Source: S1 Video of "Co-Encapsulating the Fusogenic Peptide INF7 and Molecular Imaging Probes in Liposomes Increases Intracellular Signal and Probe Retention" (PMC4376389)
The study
The authors load cultured CV1 cells (African green monkey kidney epithelial line) with liposomes carrying fluorescent tracers, with or without INF7, a pH-sensitive peptide derived from influenza haemagglutinin, and ask how the peptide affects the fate of the tracer after the liposomes are endocytosed.

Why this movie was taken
It is the INF7-containing condition; a companion movie shows control liposomes lacking INF7. Cells were incubated with the liposomes for about 1 h, washed to remove liposomes not taken up, and imaged live by widefield epifluorescence (40x oil objective). Red is sulforhodamine B, a small charged dye packed in the liposomes at 90 mM, where it is self-quenched; it fluoresces when diluted. During the experiment acetic acid (1% v/v, final pH about 3.5) is added to the bath. Single panel, one channel. The moment of acid addition in the movie, the frame interval and the scale are not given, and no clock or scale bar is visible in the two frames seen.

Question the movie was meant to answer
Does the distribution or intensity of the dye fluorescence in the cells change when the bath is acidified, and if so how and how quickly?

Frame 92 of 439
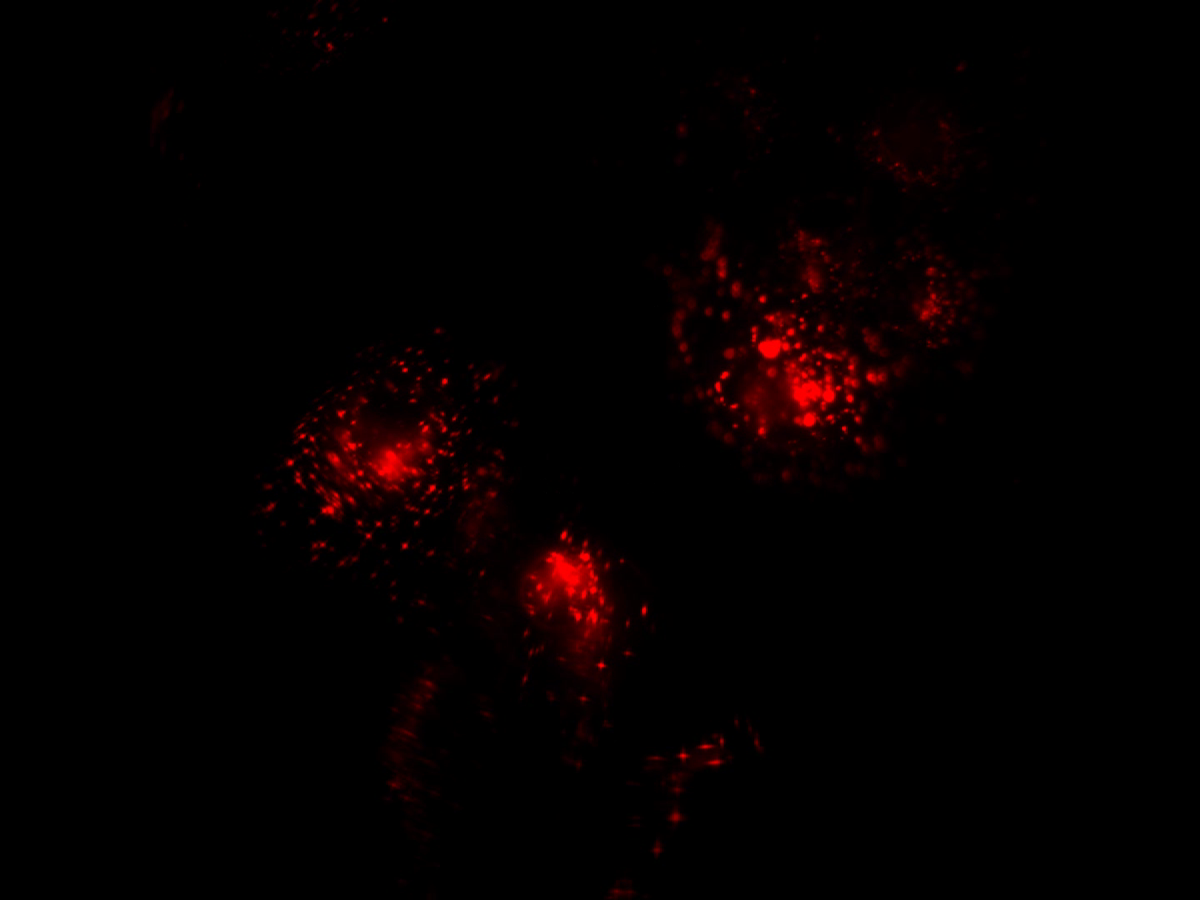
These CV1 cells have taken up dye-filled liposomes by endocytosis and now hold the sulforhodamine B mainly inside membrane-bound compartments. Each loaded cell shows many separate puncta rather than an evenly lit cytosol. In the best-loaded cells the puncta crowd into a bright central cluster, as expected if dynein has carried late endosomes and lysosomes along microtubules toward the cell centre. The larger bright bodies in one cell are probably fused or tightly clustered endosomes. Uptake varies widely between cells, and some neighbours are barely visible.

Endosomes normally acidify as they mature, from about pH 6 to below 5. In other work, INF7 folds into an amphipathic helix at such pH and disrupts membranes, much as haemagglutinin's fusion peptide does. The dye is self-quenched at 90 mM, so visible puncta suggest that some has already diluted within endosomes, although quenching is rarely complete. Escape into the cytosol would dilute it much further, spreading and possibly brightening the signal.

Acetic acid tests this step: its uncharged form crosses membranes and should acidify the cytosol and endosomes. Whether it has been added yet is unknown, but widespread release is not evident. The haze around the clusters could be out-of-focus endosomes or a little leaked dye.

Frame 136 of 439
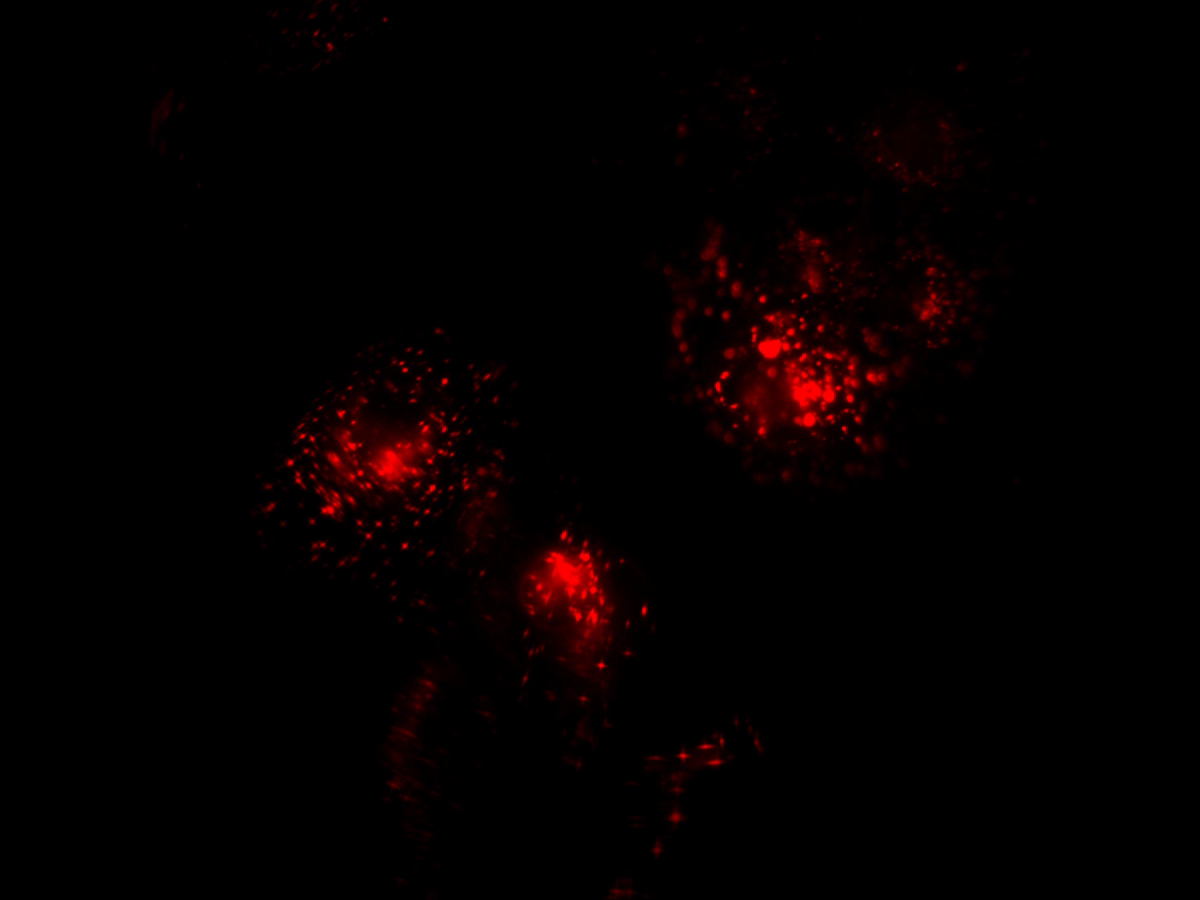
The cells give no new information over this interval, because the movie holds one picture on screen from frame 92 to about frame 136. Every punctum, large body and patch of haze is identical, so neither the steadiness of the dye nor the stillness of the endosomes can be read as biology. No time passes for the cells here that the movie records.

What remains is a single snapshot of the starting state: INF7-liposome dye held in discrete endosomes, local haze beside the clusters, and dark cytosol elsewhere. Free dye this small should cross a cell's cytosol within seconds, so haze that is confined beside the clusters is more likely out-of-focus endosomes than fresh leakage, though an earlier, small release cannot be excluded. Whether the endosomes move, leak or stay stable before acid has to be judged from the next fresh images.

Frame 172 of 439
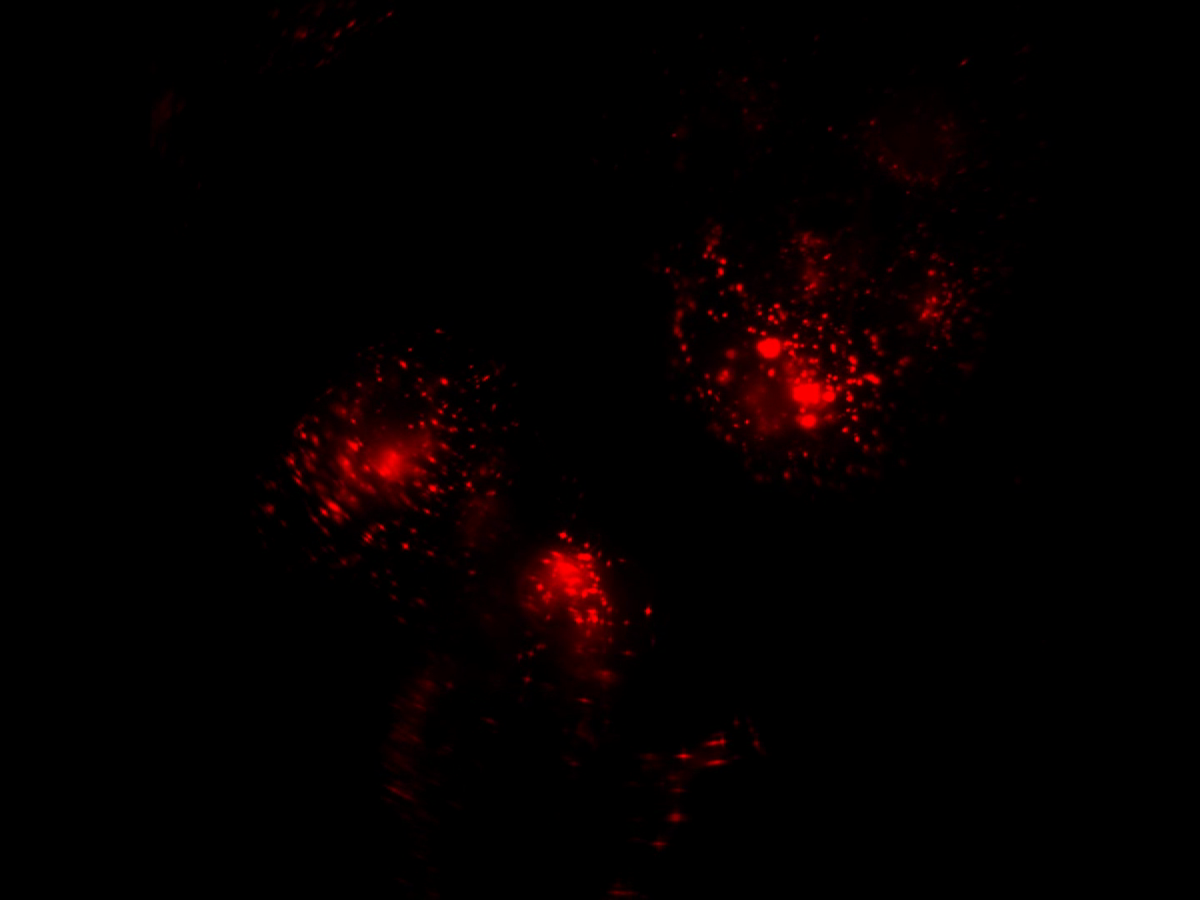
The endosomes are moving while they keep their dye. Fresh images now arrive every four or five frames, and between one image and the next many puncta jiggle while roughly a tenth shift by about their own width or more. By the end of the interval much of the fine arrangement has been reshuffled around the large bodies, which stay in place. Such movement is expected of live endosomes carried and paused along microtubules, although the image spacing is too coarse to tell directed runs from random jiggling.

No cell shows a flood of sulforhodamine B through its cytosol, and total fluorescence stays flat except for a slight rise of about 3% in the last image. INF7 therefore causes no visible burst of release at the acidity these endosomes have reached by themselves.

A focus shift accompanies the first new image: peripheral endosomes in the most heavily loaded cell tighten from soft blobs into small points, while those on one side of its neighbour smear. Many of the larger-looking peripheral bodies were thus small endosomes out of focus, whereas the few large central ones stay large and may be fused or clustered endosomes.

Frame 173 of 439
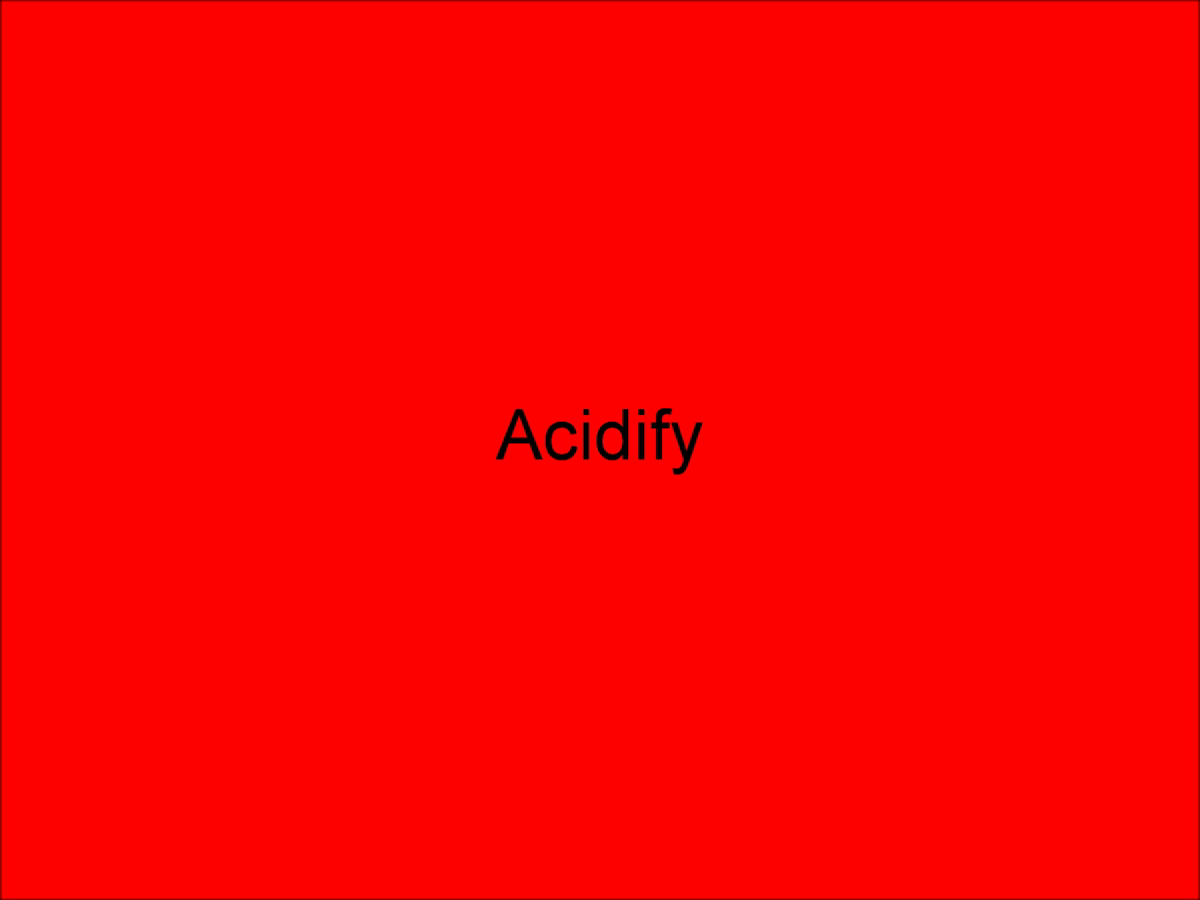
The cells now meet the acid challenge: the movie cuts to a card reading "Acidify", so this frame shows no cells and the uniform field is not dye release. The preceding frames are most likely pre-acid, although the slight brightening of every cell in the last image before the card could mean that acid was just arriving. The earlier focus shift came well before that and is unlikely to be a response to acid. Up to this point the INF7-liposome endosomes moved about and kept most of their visible dye in puncta, so whatever acidity they had reached by themselves caused no visible burst.

At pH 3.5, below acetic acid's pKa of about 4.8, roughly 95% of the acid is uncharged and should cross plasma and endosomal membranes within seconds, acidifying both cytosol and endosomes. If that drives INF7 into its membrane-disrupting form, puncta should fade as dye fills the cytosol. Sulforhodamine B is largely pH-insensitive, so a large brightening would point to dequenching. Acid this strong may also injure membranes directly, which makes the INF7-free control essential.

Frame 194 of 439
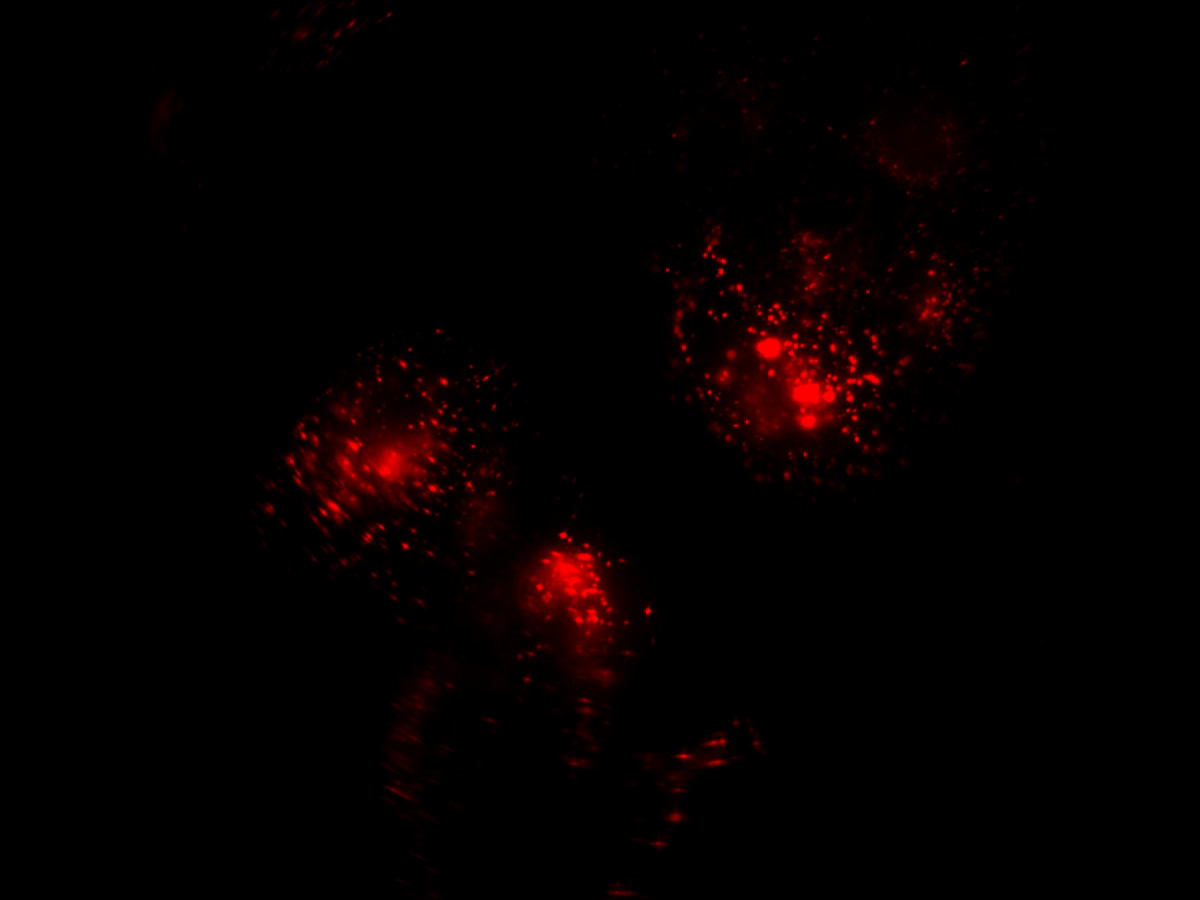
The endosomes still hold most of their visible dye when the cells reappear after the acid card, so no mass release has occurred yet. Sharp puncta fill the loaded cells, and the large central bodies in the most heavily loaded cell remain bright and compact. The first response is subtler: every loaded cell is about 5% brighter than just before the card, mostly as diffuse glow. That could be slight leakage, a small dequenching inside endosomes or a little defocus.

The puncta also sit almost exactly where they were before the card, although before it a single image step moved many of them. Either very little time has passed or endosome movement has slowed; these two images alone cannot tell. The card doesn't say how long the bath has been acidic, so acid may still be mixing in, or INF7 may still be changing conformation and assembling on the membrane.

The nucleus offers a good test. Sulforhodamine B, at about 0.6 kDa, should pass freely through nuclear pores, so real escape should light the cytosol and nucleus together while the puncta dim, which defocus alone would not do.

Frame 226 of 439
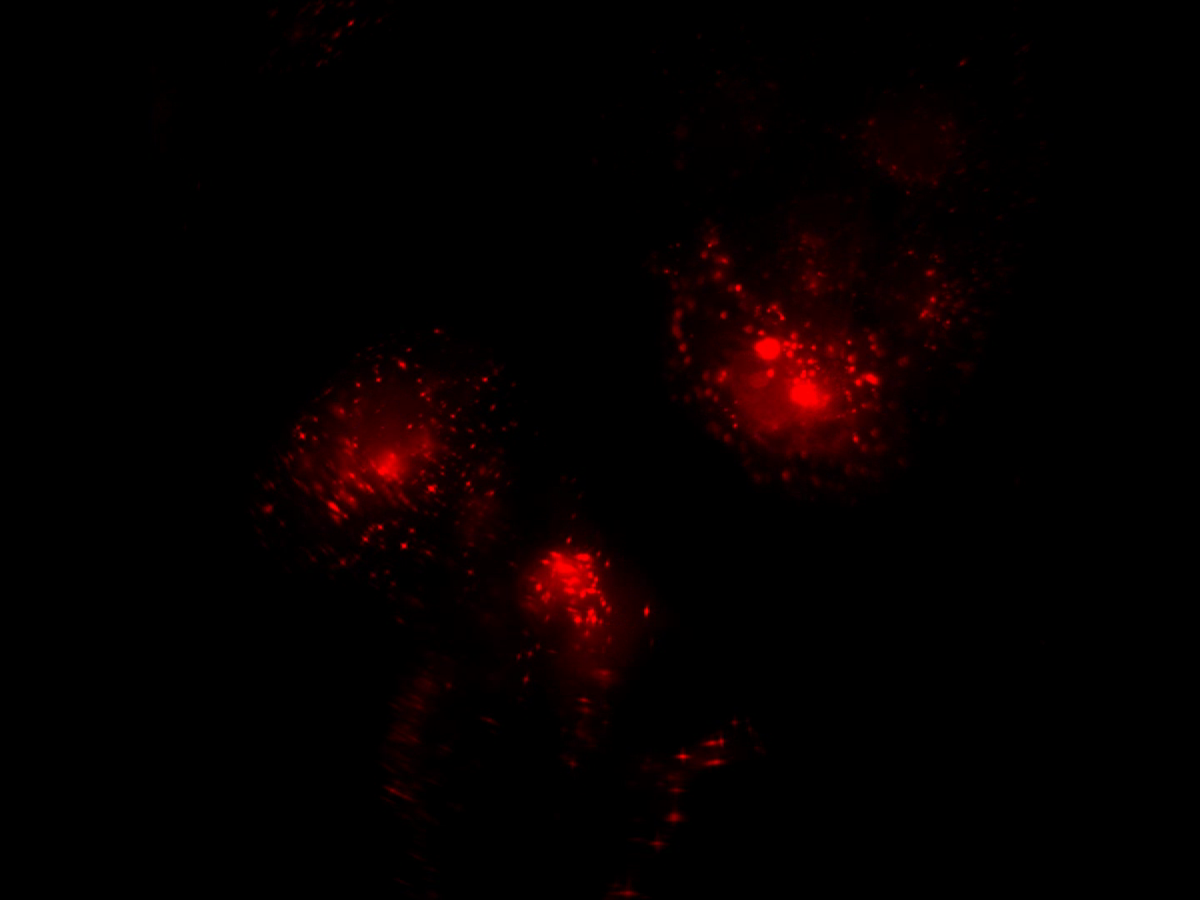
The INF7-loaded endosomes have begun releasing sulforhodamine B into the cytosol. Total fluorescence first holds within a few percent of the level seen as the cells reappeared. Then, at about frame 217, the most heavily loaded cell abruptly loses one of its large central bodies and diffuse glow spreads out to the cell margin. A smooth, rounded area beside that cluster, probably the nucleus, brightens too, as expected if dye passes through nuclear pores. The two neighbouring loaded cells also gain diffuse glow, and the left-hand one loses several puncta. One body empties while another beside it persists, so individual endosomes probably cross a permeability threshold separately.

Before this release begins, the endosomes have nearly stopped moving. Apart from small focus shifts, very few puncta change place between images, whereas many did before the card. The INF7-free companion movie shows the same arrest after its acid card, so acid itself probably halts transport, by disabling motors, depleting ATP or starting to fix the cell.

That control brightens by only about a tenth and keeps its puncta. Acid therefore stops the endosomes with or without INF7, but the emptying is seen only with the peptide.

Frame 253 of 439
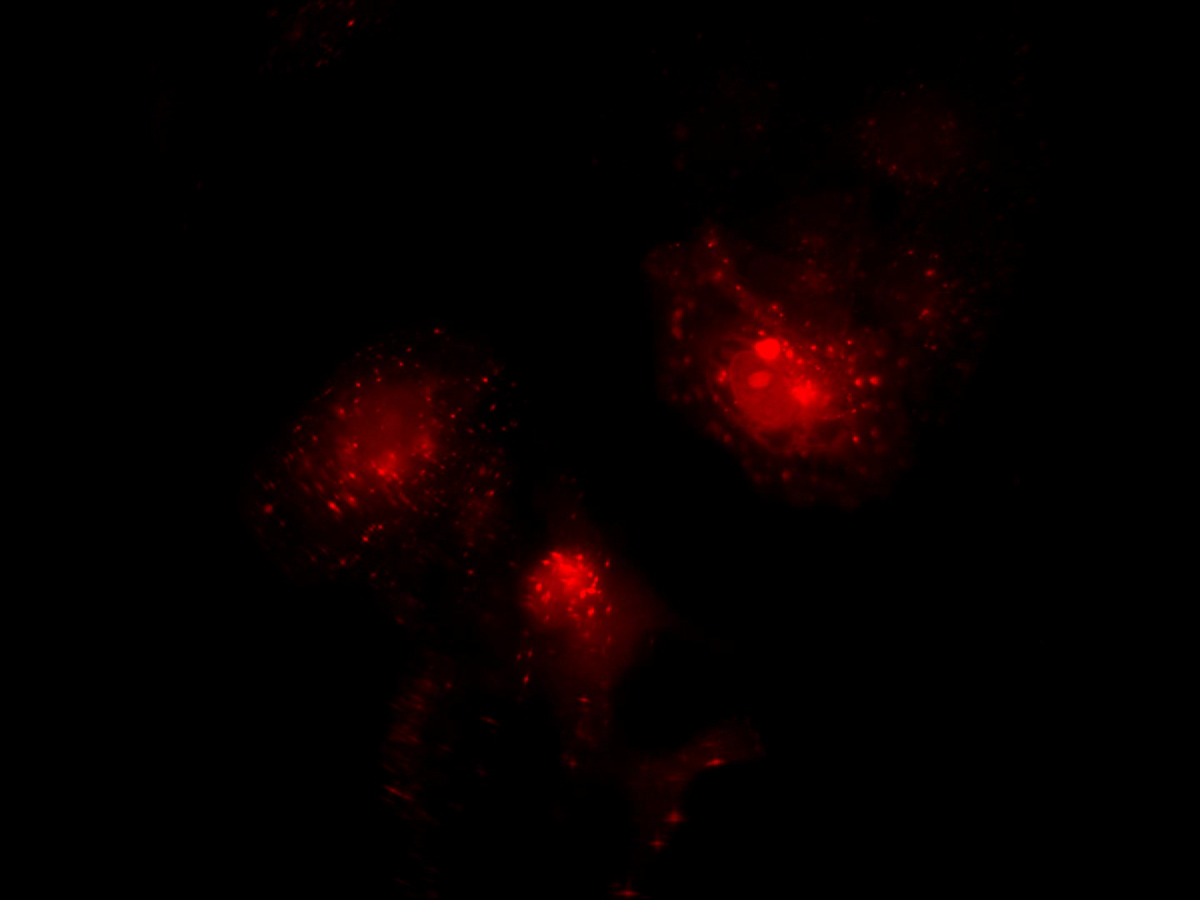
Release has now spread to several cells, filling their cytosol as endosomes empty one by one. The lower slender cell gains an even glow along its body as several puncta disappear, though a few bright ones remain. In the middle cell, a punctum at the margin vanishes abruptly and glow fills the cytosol into its pointed process. The left cell's bright cluster gives way to broad glow. Loss of single puncta alongside sharp survivors argues against defocus.

In the most heavily loaded cell, the rounded area now has a clear edge and a brighter oval inside, probably a nucleolus, which supports the nuclear reading. An overlying endosome is less likely because the oval brightens gradually with the nucleus. Sulforhodamine B binds basic protein residues in weak acid, the principle of a standard protein assay in 1% acetic acid. Such binding could explain the nucleolar signal and the fine perinuclear strands, and could help hold dye inside the cells, so its retention doesn't prove intact plasma membranes. Large central bodies and many puncta persist, so release remains incomplete.

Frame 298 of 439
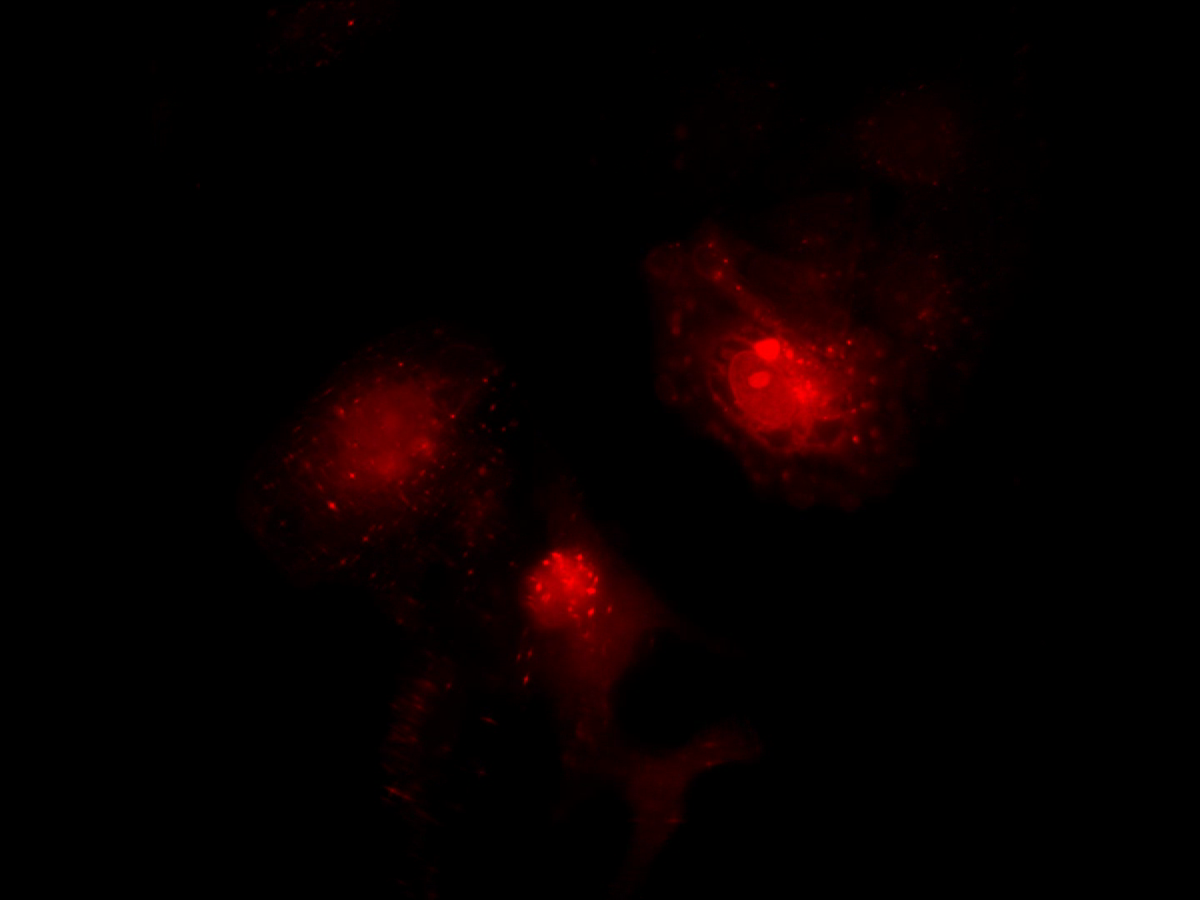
Endosomal release is now nearing completion in some CV1 cells, while others still hold intact dye stores. The lower slender cell loses most of its remaining puncta early in the interval, leaving an almost evenly lit body. The left cell empties more gradually, its scattered puncta thinning out while a smooth central glow takes over from its bright cluster and a small central spot, possibly a nucleolus, appears within it. Photobleaching alone would dim puncta without adding diffuse signal, so transfer into the cytosol explains this better.

In the most heavily loaded cell, one large central body softens into the surrounding glow while its neighbour stays compact. Many of its peripheral puncta fade too, but small focus shifts during the interval account for part of that, so how many of these emptied is uncertain. The nuclear rim, nucleolus-like oval and perinuclear strands stand out more clearly, consistent with freed dye binding cell proteins, though binding isn't tested here. The middle cell still keeps a tight group of puncta, which may be slower or more resistant stores.

Cell outlines hold and released dye stays inside, so there is no sign of gross cell rupture; acid fixation could contribute to both.

